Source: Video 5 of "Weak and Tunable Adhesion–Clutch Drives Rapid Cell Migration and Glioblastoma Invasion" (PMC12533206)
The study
The authors culture dendritic cells from mouse bone marrow and ask how migrating cells transmit force to their surroundings. They test the part played by shootin1b, a splice variant of the neuronal protein shootin1a, which couples actin flow to the cell adhesion molecule L1, by comparing wild-type cells with cells from shootin1 knockout mice.

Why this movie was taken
It compares the two genotypes in a 3D mixture of collagen gel and Matrigel with 200 ng/mL of the chemokine CCL19 applied throughout the bath, not as a gradient. Top row: WT; bottom row: shootin1b KO. Left: bright field (phase contrast); right: Hoechst, which labels nuclei and was used to trace the cells' paths. The green line on the Hoechst panels is presumably the track of the followed cell. Methods give one image per minute for 180 min for this assay, with a 20x objective; no clock or scale bar is visible in the two frames seen, and the exact span of this movie is not certain.

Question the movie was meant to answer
How do WT and shootin1b KO dendritic cells move in this gel under uniform CCL19, and does their movement differ?

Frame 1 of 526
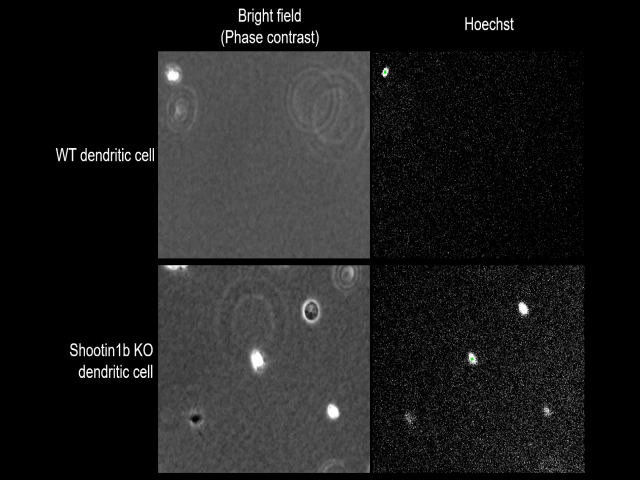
Dendritic cells sit here in a collagen-Matrigel mesh, bathed in CCL19. Mature dendritic cells sense this chemokine through CCR7, which promotes actin assembly and polarity. Because CCL19 is uniform, it can stimulate motility but provides no imposed direction, so any path should reflect each cell's own polarity and the local matrix.

In other work, dendritic cells in 3D gels crawl in an amoeboid way: actin polymerises at the front and flows rearward, while myosin II contraction helps bring the bulky nucleus through the pores. To advance, the cell must pass some of that flow's force to the matrix. Shootin1b is proposed to act as a clutch, coupling actin flow to L1, which could grip laminin, abundant in Matrigel. The knockout tests whether losing this link slows or shortens migration, or whether other adhesions or simple wedging against fibres suffice.

At the start, the traced WT and KO cells are both compact, with no long protrusion resolved, and their Hoechst-stained nuclei carry only a starting mark. Other KO cells are also rounded; their uneven sharpness and nuclear brightness probably reflect depth in the gel. A single frame cannot show whether any cell is already moving, and compact shape alone does not reveal a genotype difference.

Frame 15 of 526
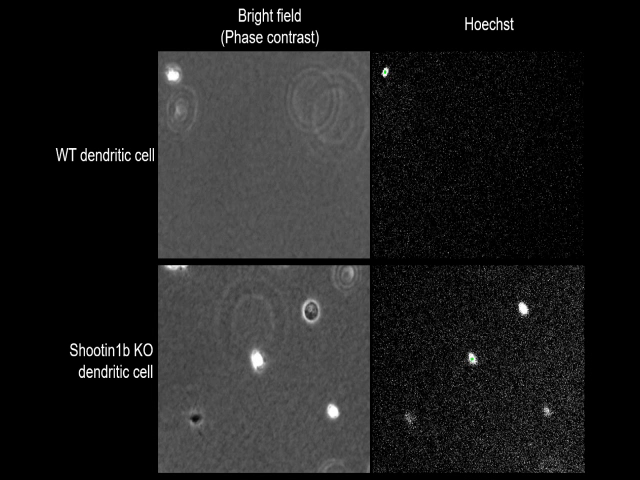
Neither the traced WT cell nor the traced KO cell has moved or changed shape. Both stay compact, with their Hoechst-stained nuclei in place and no track drawn out, and the other KO cells are just as unchanged. This probably says little about the cells, because even the fine background grain in the Hoechst panels looks the same, as if the opening image were being held. The stillness therefore can't be read as a delay in the CCL19 response, or as poor grip on the matrix in either genotype. The comparison begins only once a nucleus moves away from its starting mark.

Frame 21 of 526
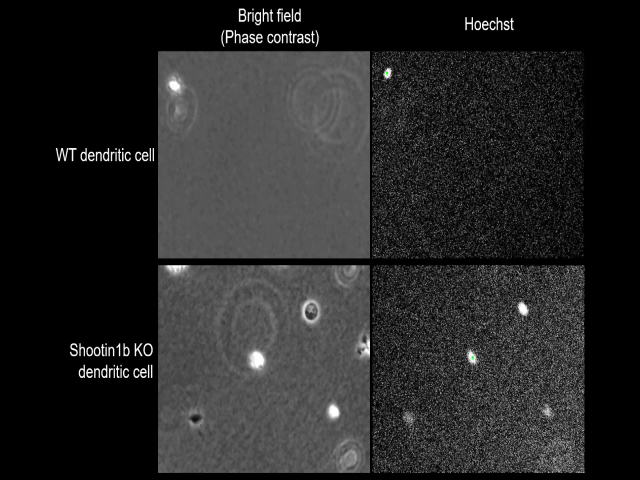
The traced WT dendritic cell has begun to crawl, while the traced KO cell is still in place. Late in the interval the WT cell's phase-bright body steps forward by about half its length, and its Hoechst-stained nucleus has so far shifted only slightly. The nucleus panel appears to run about one image behind the phase panel, so this gap does not show that the front moves before the nucleus. What it does show is that the cell already finds enough traction in the gel, under CCL19, to shift its whole body within about a minute.

The traced KO cell rounds up from a slightly elongated shape without carrying its nucleus anywhere, so it changes shape without gaining ground. Three KO neighbours also stay put, but another KO cell with an irregular outline comes into view from the edge, and an out-of-focus one shifts position. Losing shootin1b therefore probably does not abolish movement; other adhesions or wedging against fibres may supply some grip. So short an interval cannot yet separate the genotypes.

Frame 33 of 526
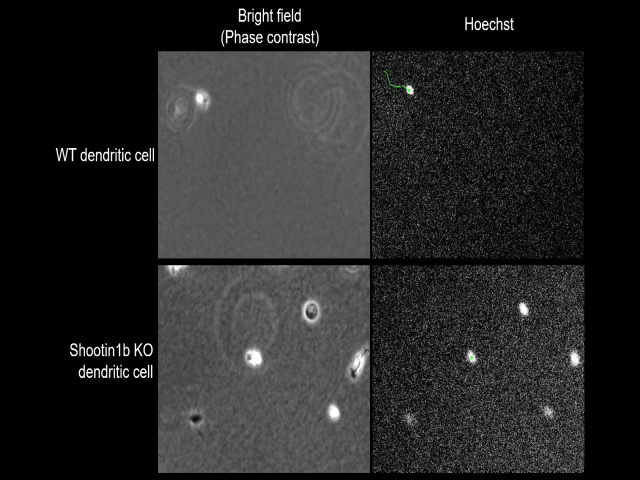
The traced WT dendritic cell is now turning its motility into real travel. Over roughly five minutes its nucleus moves about three nuclear lengths along a path that first runs one way, then bends sharply. Because CCL19 is uniform, the turn probably reflects repolarisation or a matrix obstacle. The phase-bright body and the nucleus make the same moves, with the nucleus panel about one image late, so the whole cell translocates together at this time resolution and no separate front-then-nucleus cycle can be claimed.

The traced KO cell keeps remodelling, briefly elongating and then becoming rounder, yet its nucleus barely shifts. Its cytoskeleton is therefore active without producing travel, as expected if actin flow slips without the shootin1b-L1 clutch, but weak polarity or confinement would look similar.

The KO cell at the edge stretches out and brings its nucleus into view, strengthening the case that cells lacking shootin1b can still move. Three other KO neighbours stay put.

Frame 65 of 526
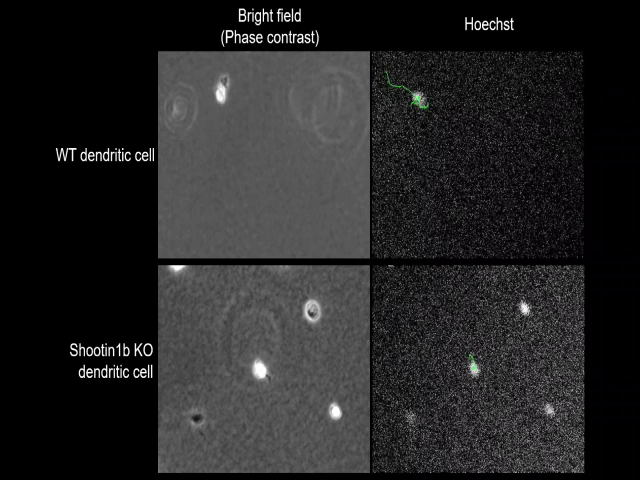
Both traced dendritic cells are now moving, but the WT cell changes direction repeatedly. Its nucleus first continues forward, then doubles back and finally turns again, tangling the track within a few nuclear lengths. With uniform CCL19 to stimulate motility but not orient it, this probably reflects unstable actomyosin polarity or matrix obstacles. It covers about nine nuclear lengths of path for little more than one of net displacement, and the dimmer, blurred nucleus suggests movement in depth as well.

The traced KO cell stays almost in place for the first two-thirds of the interval, elongates, then carries its nucleus about one nuclear length. Losing shootin1b therefore does not prevent translocation, although this cell starts late and covers less ground. The edge KO cell travels further and leaves view, so KO cells vary; three neighbours remain put.

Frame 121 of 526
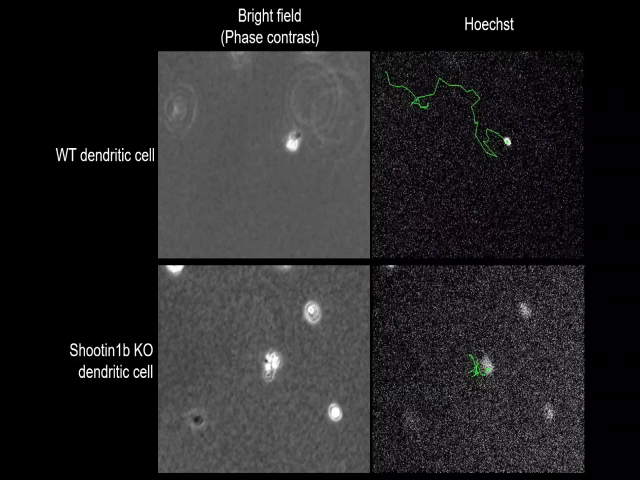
The WT dendritic cell is now converting CCL19-stimulated motility into travel. Its nucleus escapes the earlier tangle in a long run, bends sharply and continues, then doubles back in a small loop before setting off again, ending roughly ten nuclear lengths further on. It therefore holds polarity long enough to gain ground between turns, weakening my earlier emphasis on unstable polarity. Its body repeatedly shifts between compact and broad, lobed shapes, probably as actomyosin reshapes it through the mesh.

The traced KO cell also elongates, becomes lobed and compacts, but its nucleus mostly wanders back and forth, with a late sideways shift of one to two nuclear lengths. That is what slipping actin flow would predict without the shootin1b-L1 clutch, although unstable polarity or tighter local matrix could do the same. Three KO neighbours stay put. Several KO nuclei blur, so focus drift may contribute, and the flat tracks miss any movement in depth.

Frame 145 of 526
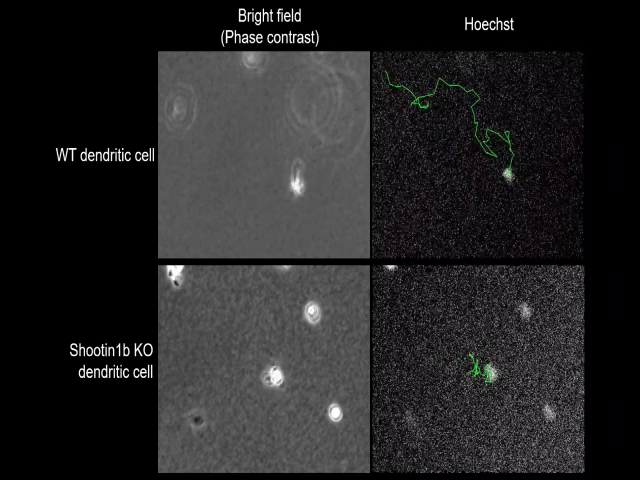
The WT dendritic cell repolarises and then makes another directed run. Its nucleus steps sideways by about one nuclear length, leaving its old heading, and stalls. It then turns back and accelerates, moving about four nuclear lengths away from the stall. As it speeds up, the rounded body stretches into a bright leading part with a fainter trailing extension. This looks like a stabilised front-rear axis, probably with actin flow gripping the matrix ahead while the rear still holds on. The nucleus blurs during the run, so the cell is probably also changing depth. A second, out-of-focus WT cell drifts near the edge.

The traced KO cell stretches, and its nucleus follows by one to two nuclear lengths, then slips partly back as the body rounds up again. It can polarise and translocate briefly but keeps under one nuclear length of the gain, consistent with traction that is not sustained, although unstable polarity would look similar. A lobed KO cell pushes in at the edge while three neighbours stay put, so knockout cells still vary.

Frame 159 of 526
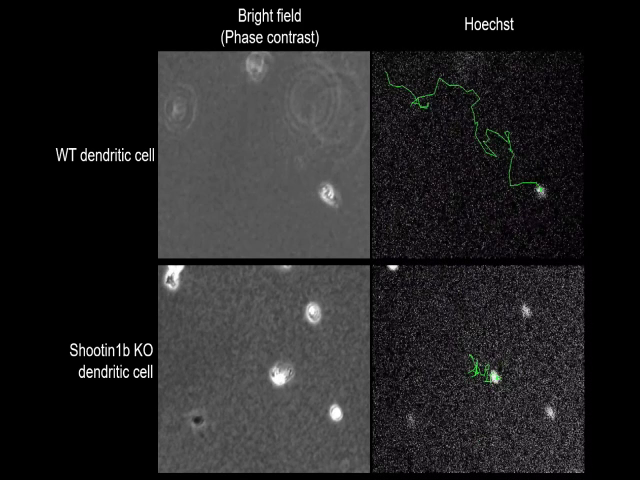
The WT dendritic cell redirects its polarity and leaves part of its rear behind. Its nucleus finishes the earlier run, turns almost at a right angle, crosses three to four nuclear lengths, slows and then bends again. As the cell turns, the trailing extension thins to a stalk and separates within about three minutes, leaving a small faint fragment in the gel. Probably the rear tip stayed attached to the matrix while the front pulled away and myosin II contracted, so the tip tore off instead of retracting. The body meanwhile forms short-lived lobes pointing different ways before becoming compact. Several actin-rich fronts may compete until one gains traction, as expected when CCL19 is uniform, although matrix pores could steer the cell too. A second WT cell pushes further in from the edge.

The traced KO cell elongates, rounds up and then spreads a broad lobe, but its nucleus stays put until a late step of about half a nuclear length. Its cortex is active with little net travel, still compatible with a weak clutch or unstable polarity. Its nucleus and its neighbours' sharpen together, so this reflects focus, not chromatin compaction. The edge KO cell changes shape while three neighbours stay put.

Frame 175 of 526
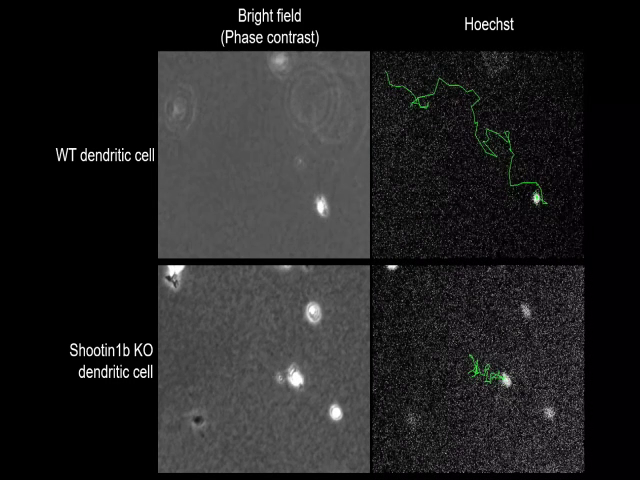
The two genotypes briefly swap roles: the WT dendritic cell spends this interval reversing polarity, while the KO cell gains slightly more ground. The WT nucleus advances about one nuclear length, then turns sharply back and to the side. During the reversal the oval body breaks into ragged lobes, contracts into a compact, bright form, then stretches into a spindle. Probably the old front loses traction and actomyosin rebuilds a new axis, although a blocked pore could also force the turn.

The KO cell withdraws its broad lobe, puts out several short-lived ones, then shifts its body and carries its nucleus about one nuclear length away from its start. A small bright fragment lies behind it, perhaps a thin tail still retracting. So some traction survives without shootin1b, perhaps from other adhesions or wedging, and my earlier picture of almost no travel was too strict. Three KO neighbours still stay put.

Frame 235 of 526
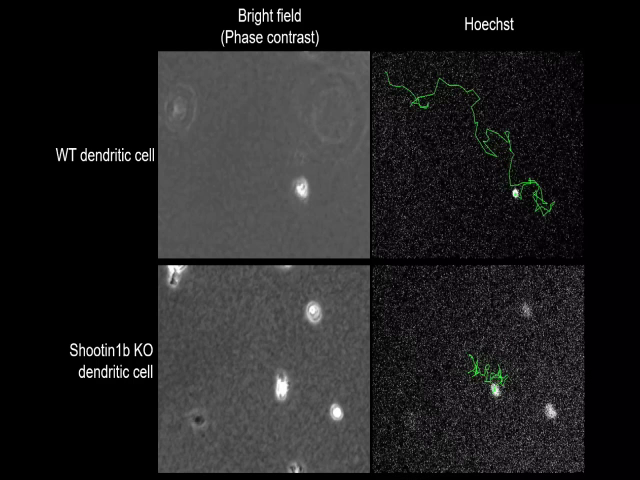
Both dendritic cells now move without gaining distance from their starts, but the WT cell covers far more ground doing so. The WT nucleus makes quick back-and-forth steps, each about one or two nuclear lengths, then a longer run back along its own route, ending near its earlier right-angle turn. Its body passes from compact to ragged, then stretches during this run with a faint lobe trailing behind, probably a rear not yet retracted. So it loses direction rather than traction: with uniform CCL19, no external cue prevents a reversal, and perhaps the space it already opened offers an easier path.

The traced KO cell briefly stretches with a dark process at one end, rounds up, and becomes a spindle again. Its nucleus oscillates, then shifts late by about one nuclear length. This supports a working but inefficient motor, though low polarity could look the same.

The second WT cell pushes in and then leaves; a new KO cell appears at the edge, while three KO neighbours stay put.

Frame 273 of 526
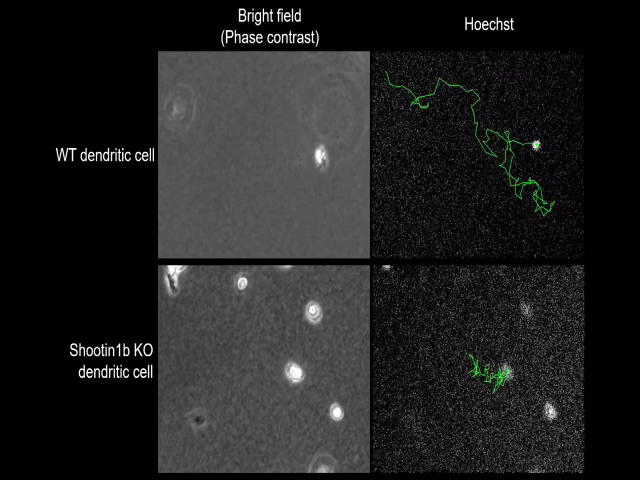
The WT dendritic cell holds its reversal, then repolarises again and breaks into new ground. Its nucleus runs back close beside its earlier route, slowly at first and then faster, before turning almost at a right angle and crossing three to four nuclear lengths of untracked gel. The body becomes ragged and lobed around the turn, then draws out into a narrow form, probably as competing fronts resolve into one. Retracing fits my guess of an easier, already opened path, but the exit shows that the cell is not confined to it.

The traced KO cell repeatedly stretches and rounds up, briefly with a dark process. Its nucleus shifts about two nuclear lengths back into its own tangle, so neither cell ends clearly farther from its start. Its force generation may be intact but poorly converted into travel.

The KO cell that had just appeared at the edge brings its nucleus in, carries it about three nuclear lengths along the edge with dark processes reaching out, and leaves, so shootin1b loss does not stall every cell. Three neighbours stay put.

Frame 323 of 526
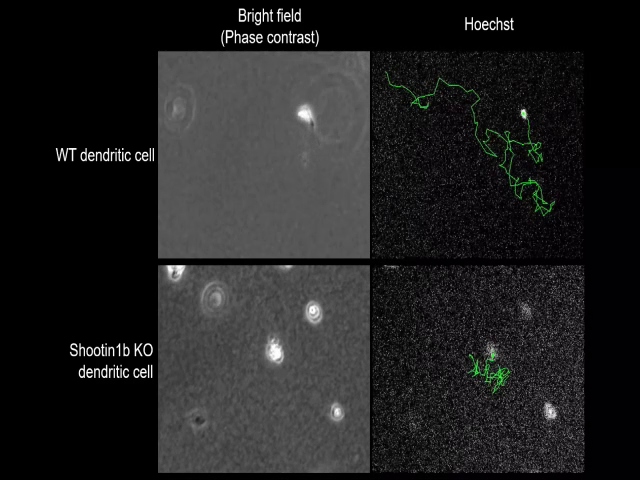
The WT dendritic cell searches locally for much of this interval, then commits to a new axis. Its nucleus doubles back repeatedly within about two nuclear lengths while the body stays compact or lobed, then makes a fast, nearly straight run of three to four. The body becomes wedge-shaped with a dark rear process. Probably one actin-rich front won out and myosin II is now retracting the rear. The faint material uncovered behind it is not a product of this retraction: it is the fragment shed from the cell's earlier tail, still close to where it was left, which the cell has searched beside and then passed.

The traced KO cell recrosses its tangle, then moves just beyond it, a net shift of about two nuclear lengths. Its body alternates between ragged and rounded. Net displacement is almost comparable to WT's here, so without shootin1b this cell still gains traction, though it rarely sustains it.

Another KO cell moves back and forth, then blurs into wide rings while its neighbours stay sharp, so it is changing depth, which flat tracks miss. One more passes through the edge; three KO neighbours stay put.

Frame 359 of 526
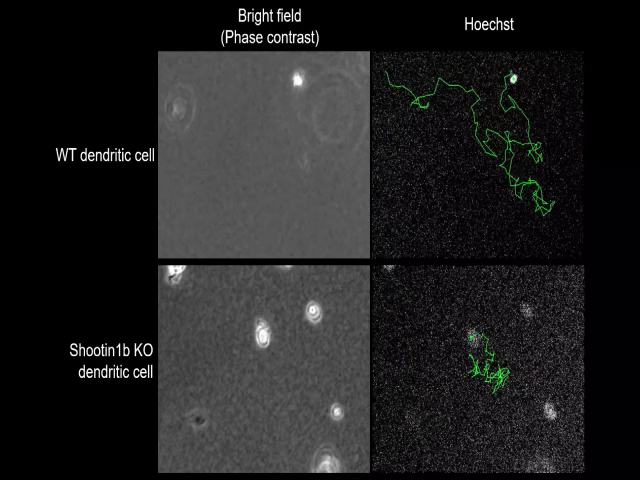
The WT dendritic cell interrupts its directed run, repolarises and speeds up again. Its nucleus advances quickly, stalls and doubles back by one to two nuclear lengths while the body turns ragged, then runs about four nuclear lengths before a short reversal at the end. The dark rear process is gone early on and nothing new is left at its site, so this tail was probably retracted, unlike the earlier one. The old tail fragment stays in place as the cell moves away, as expected if it is caught in the matrix.

The traced KO cell makes one of its clearest excursions. Its nucleus dithers in the first half, then moves away from the tangle and turns sideways, a net shift of two to three nuclear lengths, while its pitted, lobed body takes on a smoother outline. Traction and brief polarity therefore survive without shootin1b, perhaps through other adhesions or wedging, but the runs stay short.

The out-of-focus KO cell wanders out of view and another pushes in from the opposite edge; three neighbours remain put.

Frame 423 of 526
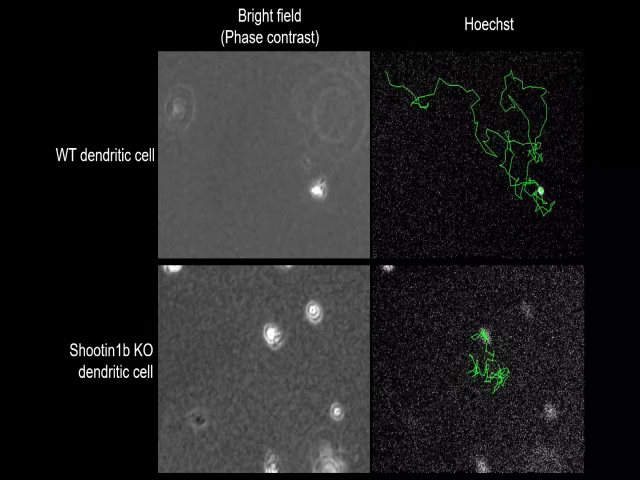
The WT dendritic cell makes one of its most persistent runs, then loops back into gel it has already visited. Its nucleus sets off sideways, curves round and speeds up, slows as it crosses the site of its earlier local search, then pushes on to the older tangle beyond, roughly ten nuclear lengths away. The body is lobed at the start, stretches in the fast phase and becomes ragged at the slowdown. It probably keeps one front-rear axis, with myosin II retracting the rear while actin flow grips ahead. Much of the return route is new, which weakens my guess that opened paths guide its reversals. The faint material still stays behind.

The traced KO cell steps back about one nuclear length early, then dithers there. It puts out a thin process and withdraws it without the nucleus following, then forms lobes on the same side. That is consistent with protrusion without sustained traction, although weak polarity could look the same. Another KO cell enters at the edge; three neighbours stay put.

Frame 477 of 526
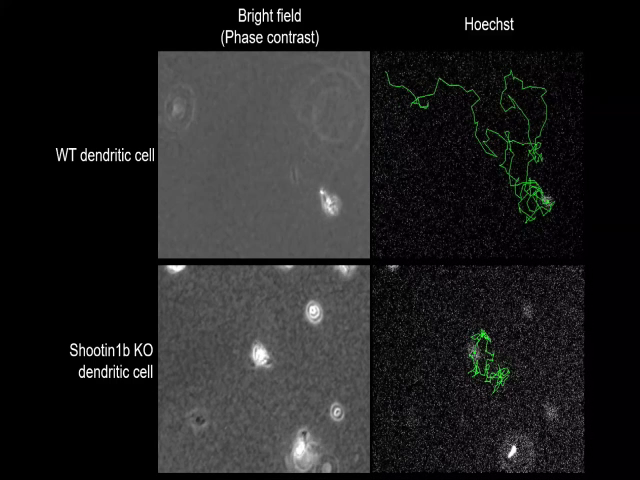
The WT dendritic cell keeps its speed but loses persistence, circling within its older tangle. Its nucleus travels sideways, curves onward, stalls while the body rounds up, then turns back fast over three to four nuclear lengths before veering again, ending only one or two from where it began. In the fast step two thin processes trail the rounded body, then vanish by the next turn, probably as myosin II retracts the rear. The old tail fragment, still until now, is carried about two nuclear lengths after the departing cell, with a faint thin strand between them, and begins to slip back once the cell turns toward it. Probably the cell caught it while passing and tugged it through a tether, which would be a direct sign of pulling force, although a local shift of the matrix could also move it.

The traced KO cell barely shifts, then late on turns ragged and carries its nucleus about two nuclear lengths, which returns it to within half a nuclear length of its starting point.

At the edge, another KO cell's nucleus sharpens, and the cell, with dark processes reaching out, heads toward and then overlaps a separate out-of-focus cell. Its nucleus becomes two-lobed and elongates as it moves about five nuclear lengths in roughly five minutes, probably squeezing through a narrow space. Fast translocation therefore need not require shootin1b. Three KO neighbours stay put.

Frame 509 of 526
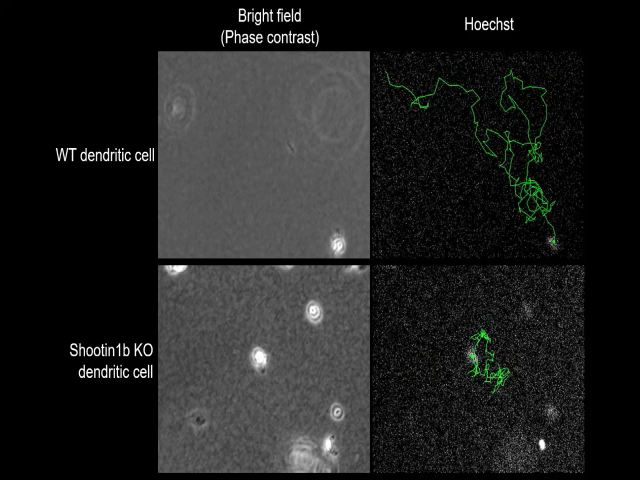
The WT dendritic cell breaks out of its circling and makes a last directed run. Its nucleus crosses about four nuclear lengths into new gel as the body stretches and then rounds up, probably as one actin-rich front wins out and myosin II draws in the rear. The old tail fragment moves about three nuclear lengths the other way, past its former resting place, as if released from a pull, though the matrix itself may have shifted. The traced KO cell changes from ragged to a smoother outline, but its nucleus hardly moves. After that, every cell and even the Hoechst grain look unchanged, so the final image is probably held rather than the cells stopping.

WT ends farthest from its start, more than 25 nuclear lengths away, whereas the KO nucleus ends almost exactly where it began. That fits shootin1b helping turn actin flow into traction, but one traced cell each cannot prove it or exclude weak polarity.

The bright KO nucleus at the edge keeps going, about four nuclear lengths in five minutes, becoming two-lobed and then compact as it emerges beyond the out-of-focus cell, which stays behind. Its speed is close to that of the WT cell, so the traced KO cell does not set the limit for knockouts.

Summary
Uniform CCL19, sensed through CCR7, can stimulate dendritic cells to move but supplies no direction, so each cell must break symmetry itself. In the proposed mechanism, shootin1b couples retrograde actin flow to L1, turning flow into traction, while myosin II helps bring the rear and nucleus along. None of these molecules is visible here.

After a held opening (to about frame 19), the WT cell starts crawling by frame 21, tangles its path by 65, then alternates runs, stalls and reversals. It sheds a piece of its tail by 153, makes long runs by 121, 323 and 423, circles around 477, where it appears to tug the old fragment, and escapes again before the final held image (from about 491). The traced KO cell repeatedly elongates, forms lobes and rounds up, but its nucleus mostly dithers, with modest excursions by 175, 323 and 359. It gets about five nuclear lengths from its start at most, near 175, and ends almost exactly where it began; WT ends more than 25 away. The roughly 180 image changes, at one per minute, make this about three hours.

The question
The movie answers partly. The traced WT nucleus covers more than twice the path of the KO nucleus (about 7 against 3 tenths of a nuclear length in a typical minute) and holds its heading over several minutes, whereas the KO track spreads more like a slow random walk. Frames 65, 175, 323 and 509 show the divergence. Losing shootin1b does not abolish movement: the traced KO cell translocates, others cross the edges (33–65, 245–268), and one moves about one nuclear length per minute (463–487), close to WT speed. The traced difference fits weaker traction, but poor polarity, tighter matrix or cell health could look similar. One traced cell per genotype cannot establish a population difference, flat tracks miss movement in depth, and neither actin flow nor force is measured.

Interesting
1. The traced KO cell keeps changing shape with little travel (33, 159, 423). Cortical activity and traction may be separable. I am fairly sure of the behaviour, unsure of the cause. Lifeact imaging with traction microscopy, plus shootin1b re-expression, would distinguish slipping flow from unstable polarity.

2. KO cells vary: three neighbours stay put while others travel, one nearly as fast as WT. Three WT neighbours in a companion clip at 20 ng/mL CCL19 also stay put for the whole recording, and the WT cell traced there stays within about ten nuclear lengths of its start, so immobility and a compact track are not unique to the knockout. Viability, CCR7 level, maturation or local pore size could explain this. Confidence is high for variability, low for cause. Live–dead and CCR7 staining, with tracking of many cells in 3D, would test it.

3. The WT cell tears off a tail fragment (145–153), and when it circles nearby much later the fragment follows it by about two nuclear lengths along a faint strand (430–450), then moves back past its old place (465–490). I am confident of the fragment's origin and movement, less so that the strand is a tether under tension. Membrane labelling with bead tracking in the gel would show whether the cell pulls on it.

4. The WT cell alternates runs with local recrossing (273–477). It could be searching, following matrix openings, or responding to chemokine it depletes; in other work, CCR7 uptake of CCL19 lets dendritic cells generate gradients. I am confident of the pattern, but the explanations are guesses. Fluorescent CCL19, internalisation-defective CCR7 and collagen reflection imaging would separate them.

